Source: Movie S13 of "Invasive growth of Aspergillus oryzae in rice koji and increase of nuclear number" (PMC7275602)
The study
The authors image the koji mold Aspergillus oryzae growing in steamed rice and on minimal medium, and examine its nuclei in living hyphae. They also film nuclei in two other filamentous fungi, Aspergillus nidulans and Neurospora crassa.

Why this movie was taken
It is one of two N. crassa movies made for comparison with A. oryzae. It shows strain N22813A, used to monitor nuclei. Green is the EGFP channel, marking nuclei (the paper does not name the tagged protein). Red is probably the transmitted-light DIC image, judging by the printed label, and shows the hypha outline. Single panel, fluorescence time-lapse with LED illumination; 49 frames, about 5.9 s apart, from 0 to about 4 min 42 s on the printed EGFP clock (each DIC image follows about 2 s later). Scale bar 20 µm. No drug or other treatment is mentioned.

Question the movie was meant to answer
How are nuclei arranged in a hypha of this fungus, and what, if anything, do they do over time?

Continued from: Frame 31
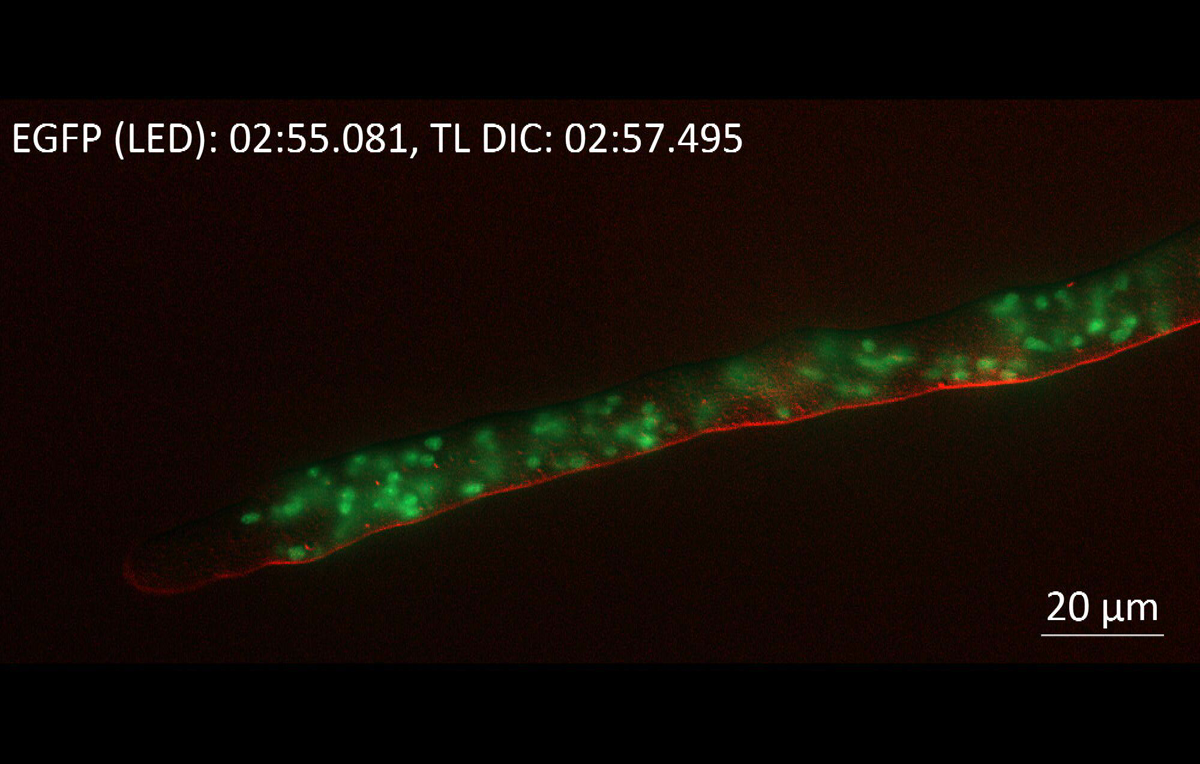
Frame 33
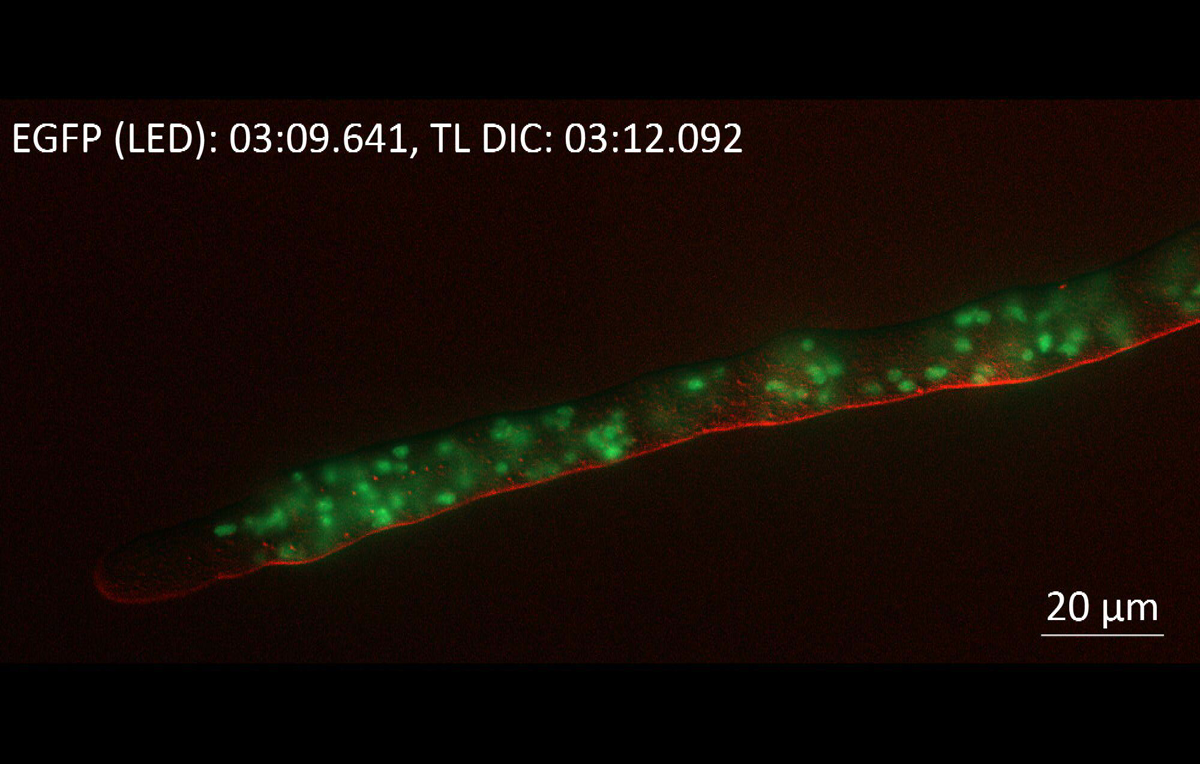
The front of the hypha has come back into step. The apex gains about 5 µm in 14.6 s (roughly 20 µm/min), and the leading nucleus covers about 4.5 µm, so the nucleus-free zone barely changes, at about 22 µm. Nuclei in the front group mostly keep their neighbours and move 5–6 µm, with small unlabelled granules beside them shifting at the same rate, which again suggests cytoplasm carrying both.

Farther back, nuclei still travel faster: about 6–8 µm in the middle of the hypha and 7–9 µm near the rear. Followers therefore close on the group ahead, and one cluster tightens. Because cytoplasm barely compresses, these nuclei probably sit in fast lanes balanced by slower fluid elsewhere; the hypha's uneven width may contribute.

At the bend, the nucleus that stalled beside the upper wall is probably the one now moving tipward again, about 7–8 µm, while a round follower covers about 10 µm and catches up with it. Both moving off together fits a temporary hold-up and weakens the case for lasting anchoring. No nucleus clearly divides.

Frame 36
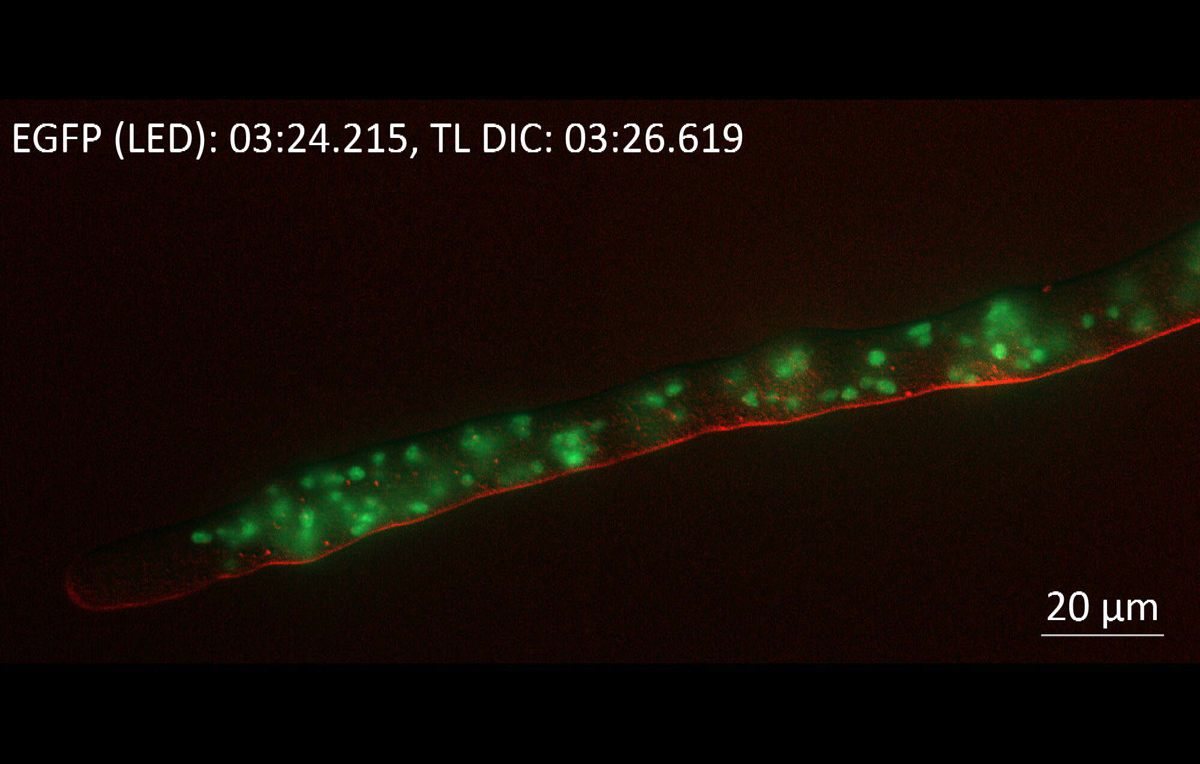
The tip region grows steadily while a clear fast lane runs through the cytoplasm behind it. The apex advances about 5 µm in 14.6 s (roughly 20 µm/min), and the leading nucleus about 4 µm, so the nucleus-free zone lengthens slightly, to about 23 µm. Front-group nuclei mostly keep their order and move 4–5 µm, those behind them 6–7 µm.

Just ahead of the bend, one nucleus away from both walls travels nearly 14 µm (over 50 µm/min), overtaking a pair beside the upper wall that covers about 8 µm. An unlabelled granule near it moves at a similar rate late in the interval, whereas two granules at the walls creep only 2–2.5 µm. This fits flow that is slowest at the wall, although microtubule motors could add to the nucleus's speed.

At the bend, followers gather into a blurred cluster, as slowed nuclei did there earlier; slow cytoplasm or overlap in depth could explain it. No nucleus clearly divides.

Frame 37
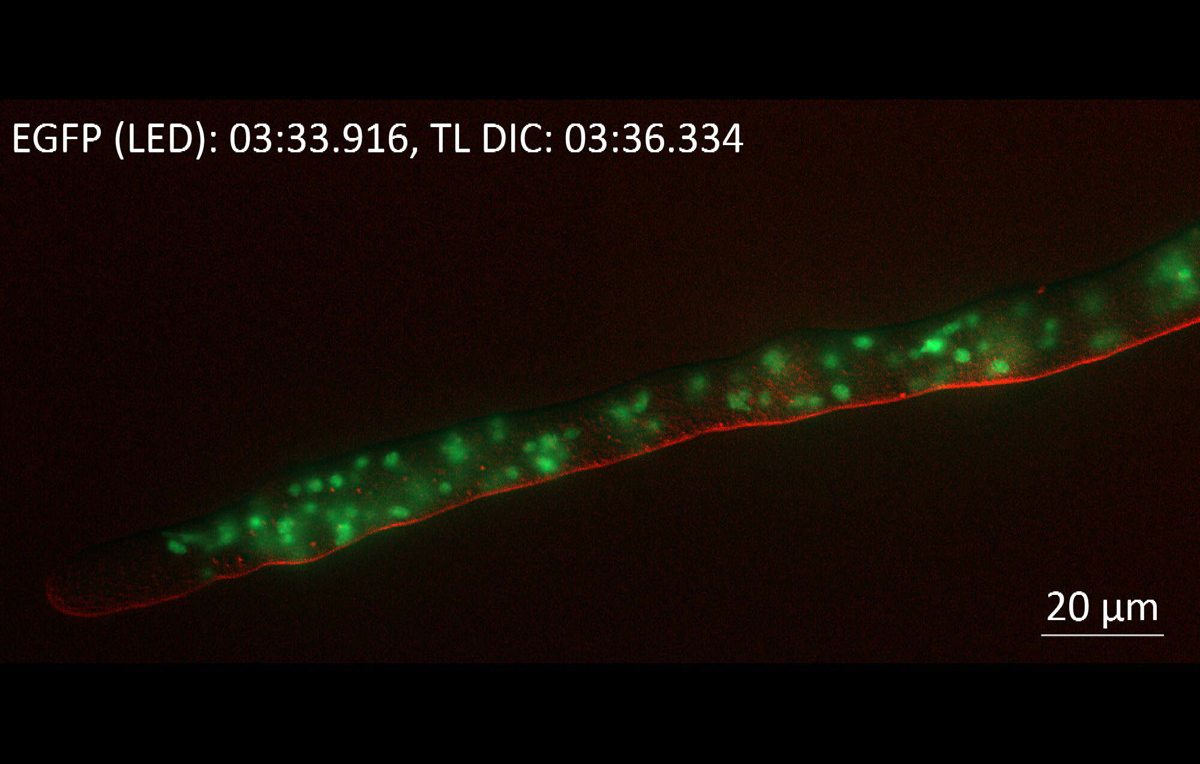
The nuclei gathered at the bend are released forward in a stretched-out file, so that cluster was a passing crowd, not a lasting hold-up. In under 10 s the blurred group resolves into a bright nucleus, tapered toward the apex, with others strung behind it near the upper wall, probably about 12 µm ahead of the blur's former centre. Two compact nuclei on the lower side move only about 6 µm. Part of the earlier crowding was therefore probably overlap in depth. Faster streaming could draw the group out; microtubule pulling might explain the taper, though overlapping nuclei could mimic it.

The apex grows steadily, about 3.5 µm (near 21 µm/min), and the leading nucleus covers about 4 µm, so the nucleus-free zone stays near 22 µm. Front-group nuclei keep their order and advance 2.5–4 µm, those in mid-hypha 4–6 µm, and those just ahead of the bend 7–10 µm. Followers are still closing on the front. Another nuclear group arrives from behind, continuing the uneven supply. No nucleus clearly divides.

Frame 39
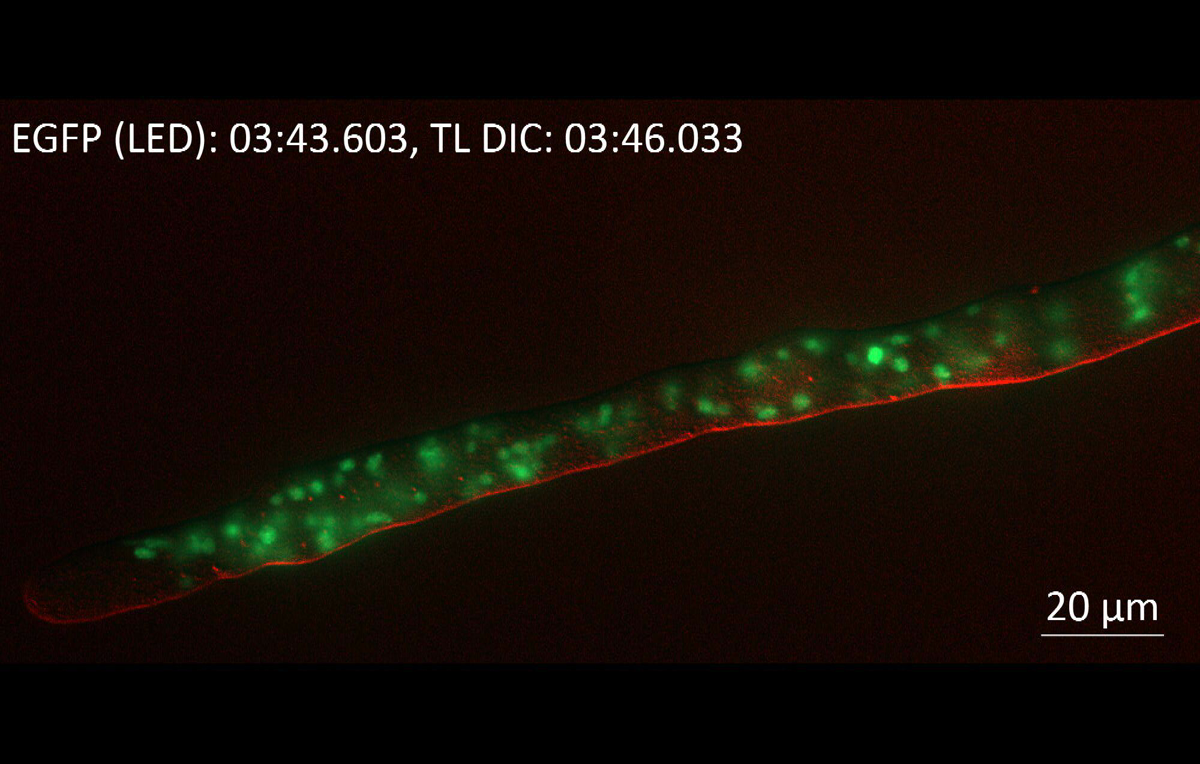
Flow behind the tip is surging again, and the file released at the bend now travels forward as one body. Its bright lead nucleus covers about 10 µm, quickening from roughly 50 to 60 µm/min, and the two compact nuclei on the lower side, slower before, also cover about 10 µm. Because the one nearest the lower wall keeps pace, cytoplasm here seems to move more like a plug than in lanes, consistent with bulk flow. The lead nucleus loses its taper and looks round, while its trailing streak resolves into separate nuclei, so the taper was probably overlap more than microtubule pulling.

Speed falls toward the front: mid-hypha nuclei move 4–6 µm and most front-group nuclei 3–4 µm. The apex gains nearly 4 µm (about 23 µm/min), but the leading nucleus covers over 5 µm, shortening the nucleus-free zone to about 20–21 µm.

The next group from behind sharpens into a row across the hypha, still moving tipward. No nucleus clearly divides.

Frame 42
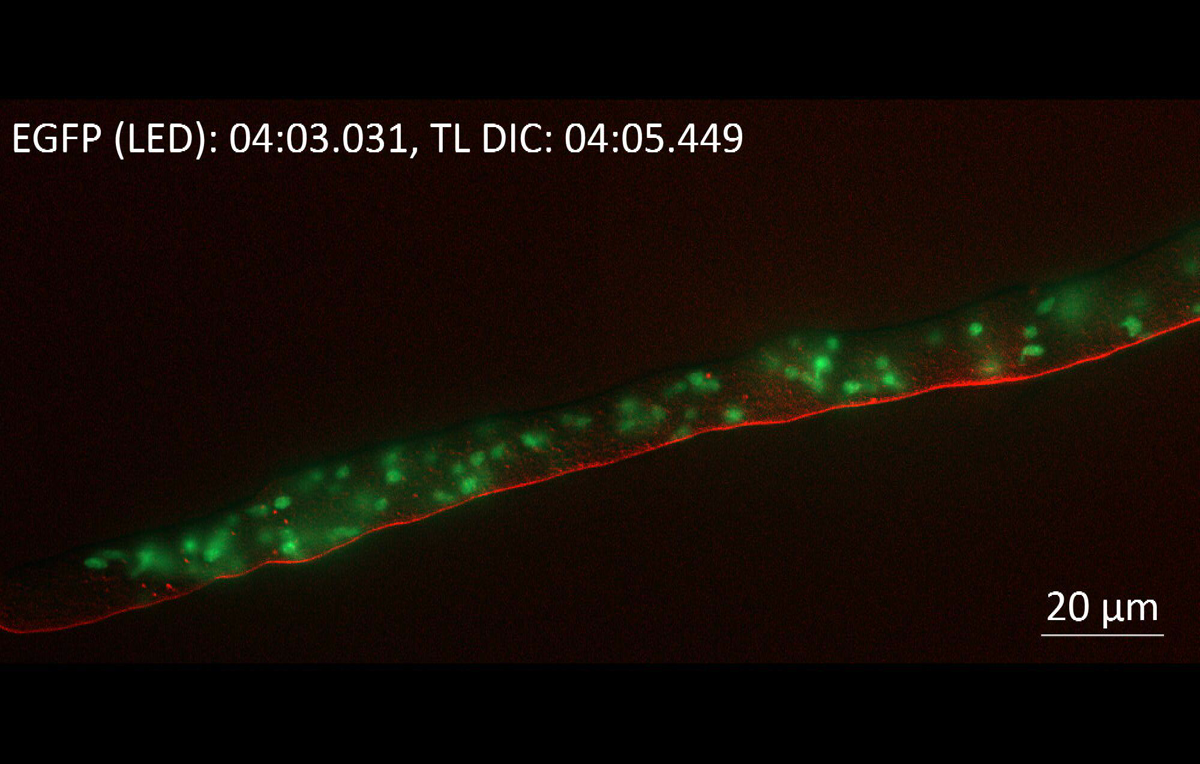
The crowded file has braked on entering a second bulge in the hypha, about 30 µm nearer the tip than the bend that released it, while nuclei arriving from behind still stream fast. The bright lead nucleus moves at roughly 50 then 40 µm/min, but its probable continuation covers only 1–2 µm in the last 10 s, inside a tangle of overlapping nuclei. Both hold-ups lie where the upper wall bows out and the hypha widens from about 11 to 13–14 µm. Slower or recirculating fluid in wide stretches is therefore likelier than a single anchoring site, though transient microtubule attachment could add to it. Last interval's plug-like motion was brief.

The following row travels 15–18 µm (over 45 µm/min) and largely keeps its order, so it is closing on the slowed group. Its lower member gains a thin tail pointing tipward; shear or a motor pulling on it could do this.

Front-group nuclei move 6–9 µm, the leading one about 8 µm and faster late on, so the stall does not block supply ahead. The apex gains about 3 µm in the first 10 s (near 19 µm/min), then leaves the field, so the nucleus-free zone can no longer be measured. No nucleus clearly divides.

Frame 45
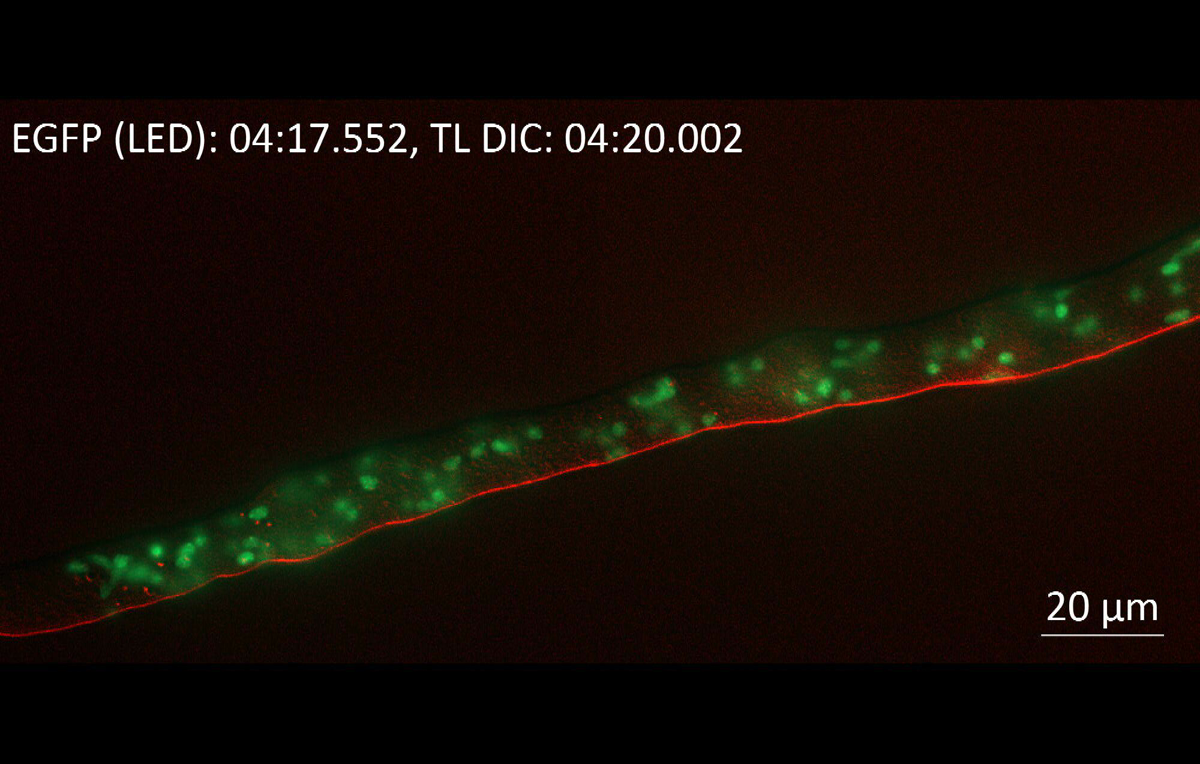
Forward flow is braking along much of the visible hypha, so what began as a local stall at the front bulge now looks like part of a wider slowdown. Two compact nuclei beside the lower wall there cover about 5–6 µm in the first 5 s but only about 1 µm in the last. A cluster just ahead slows from about 2.3 to 1 µm per 5 s, and the leading nucleus from about 2 µm to almost nothing. Slowing this widespread fits another dip in the pressure gradient driving flow, though whether extension also falls is unknown with the apex out of view.

Farther back, at the rear bend, a spindle-shaped nucleus beside the upper wall slides about 3.5 µm rearward with a thin tail pointing away from the apex, while a bright nucleus just beneath it moves tipward. It repeats the earlier rearward run, in nearly the same place and again during a slowdown. That suggests a persistent local cause, such as dynein pulling along microtubules there or a wall eddy, which shows when forward flow weakens.

In the front bulge, the bright stalled nucleus probably also drifts 2–3 µm rearward as it dims, but overlap makes its identity uncertain. No nucleus clearly divides.

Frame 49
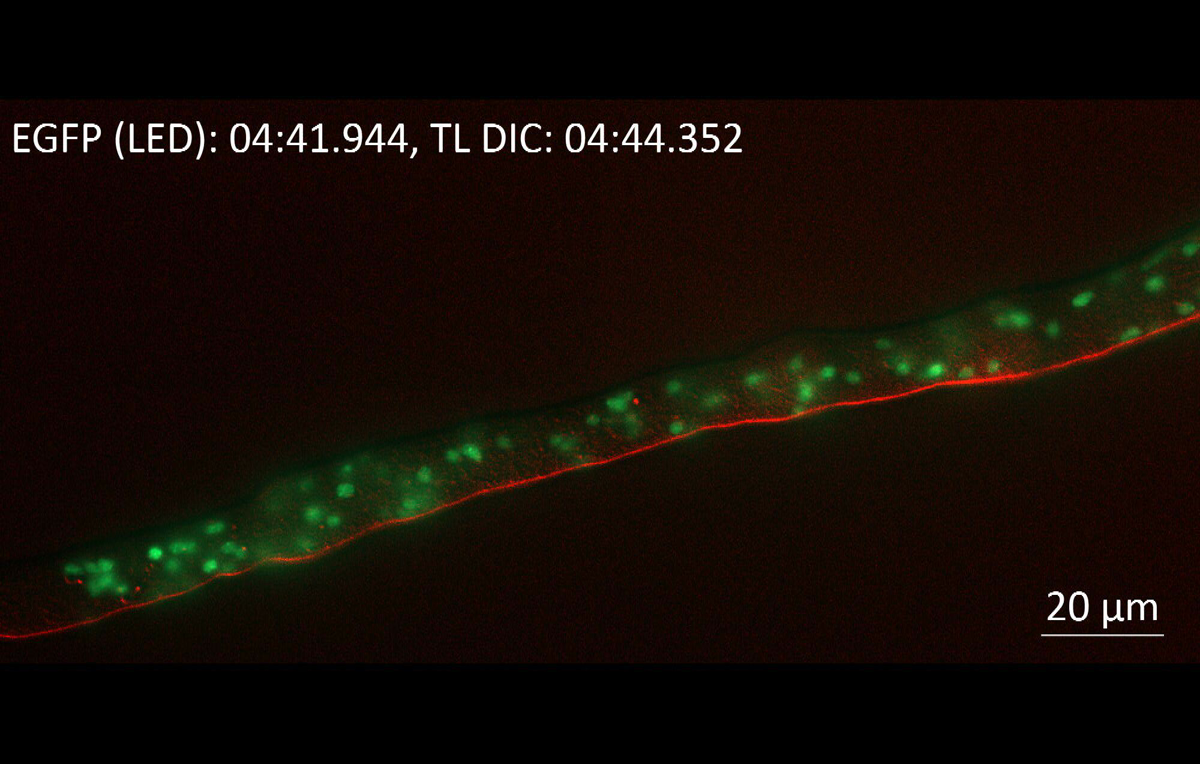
The leading nuclei have almost stopped and the slowdown has reached mid-hypha, while farther back cytoplasm restarts in places, so nuclei bunch toward the front. The leading nucleus gains only about 1 µm in 24 s and the bright one behind it barely moves, yet followers arrive by 6–7 µm and the foremost group packs into a compact cluster. Behind them, typical nuclear speed falls from about 13 to 7 µm/min. With the apex out of view, either extension has dipped too or the nucleus-free zone is lengthening.

Ahead of the front bulge, a cluster almost stands still for about 5 s, then resumes at roughly 18–25 µm/min with an unlabelled granule keeping pace beside it, which favours bulk flow restarting. Around and behind the bulge, nuclei along the lower side advance, some at over 45 µm/min, while an elongated patch near the upper wall holds for the last 10 s; uneven streaming or local anchoring could do this.

One overlapping pair separates by about 4 µm, more likely sheared apart than divided. Over the whole movie, nuclei stay crowded and move mainly tipward in surges, with no clear division.

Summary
This *N. crassa* hypha extends at its apex while a crowded population of nuclei is carried tipward in shared cytoplasm. From 0:00 to 3:34 the tip advanced about 70 µm, averaging near 20 µm/min, while bends in the older wall stayed put. Extension dipped around 1:18 and again, to 7–9 µm/min, from about 1:42 to 2:06. Nuclei along the visible hypha slowed and recovered with it, which suggests a shared, probably pressure-driven, force. During the second dip the apical dome swelled, then restarted narrower.

Flow was not uniform. Lanes moved at different speeds around 2:36 and 3:24. By 3:44 a more plug-like surge carried nuclei well behind the tip at up to about 60 µm/min while the apex kept to about 20, so tip growth and flow behind it were only partly coupled. Nuclei slowed or stalled at two bulges in the hypha. Unlabelled granules often kept pace with neighbouring nuclei, favouring bulk flow, with motors possibly adding local differences. The nucleus-free zone shortened from about 28 to 18–19 µm by about 2:21–2:36, then recovered to 22–23 µm. After the apex left view, around 4:03, flow braked and the leading nuclei nearly stopped, packing together by 4:42.

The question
Nuclei are scattered several abreast in irregular clusters and gaps, not in single file or at even spacing, behind an apex that stayed free of labelled nuclei while in view (0:00, 1:18, 2:55, 3:34). This agrees with other work, in which *N. crassa* nuclei keep no fixed distance and divide out of step (PMC7600787). Over time they travel mainly tipward, in surges and pauses. They overtake one another, bunch and spread, and occasionally drift back (2:11, 4:18). The movie answers arrangement and movement clearly for this one hypha. It answers the rest partly: no division was clearly seen, but under five minutes with overlapping nuclei in one focal plane cannot exclude it. It does not identify the driving force, and one hypha cannot stand for the species.

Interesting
1. Extension and nuclear speed dip together (1:18; 1:42–2:06), yet the surge behind the tip near 3:40 leaves extension unchanged. Turgor or flow may fluctuate, or apical vesicle supply may falter. I am fairly sure of the dips, unsure of the cause. Tracking beads or granules with a Spitzenkörper marker, before and after mild osmotic shifts, could separate these.

2. The nucleus-free zone stretches and shrinks (28 to 18–19 to 22–23 µm). Its boundary may reflect the balance of flow and extension more than a fixed barrier. I am confident of the change, moderately of the interpretation. Comparing it under actin or microtubule inhibitors, with growth rate measured, would test this.

3. Nuclei slow or stall at two bulges about 30 µm apart (rear 2:55, front 4:03), where the hypha widens from about 11 to 13–14 µm. At the rear one, tapered nuclei beside the upper wall slid rearward along nearly the same path twice (1:42–2:06 and 4:08–4:18), both times while forward flow was weak. Local geometry could slow or recirculate fluid, or dynein could pull nuclei along microtubules there. I am fairly sure of the stalls and reversals, though overlap blurs some identities, and unsure of the cause. Fast 3D imaging with labelled microtubules, a dynein mutant and hyphae grown in shaped channels would help.

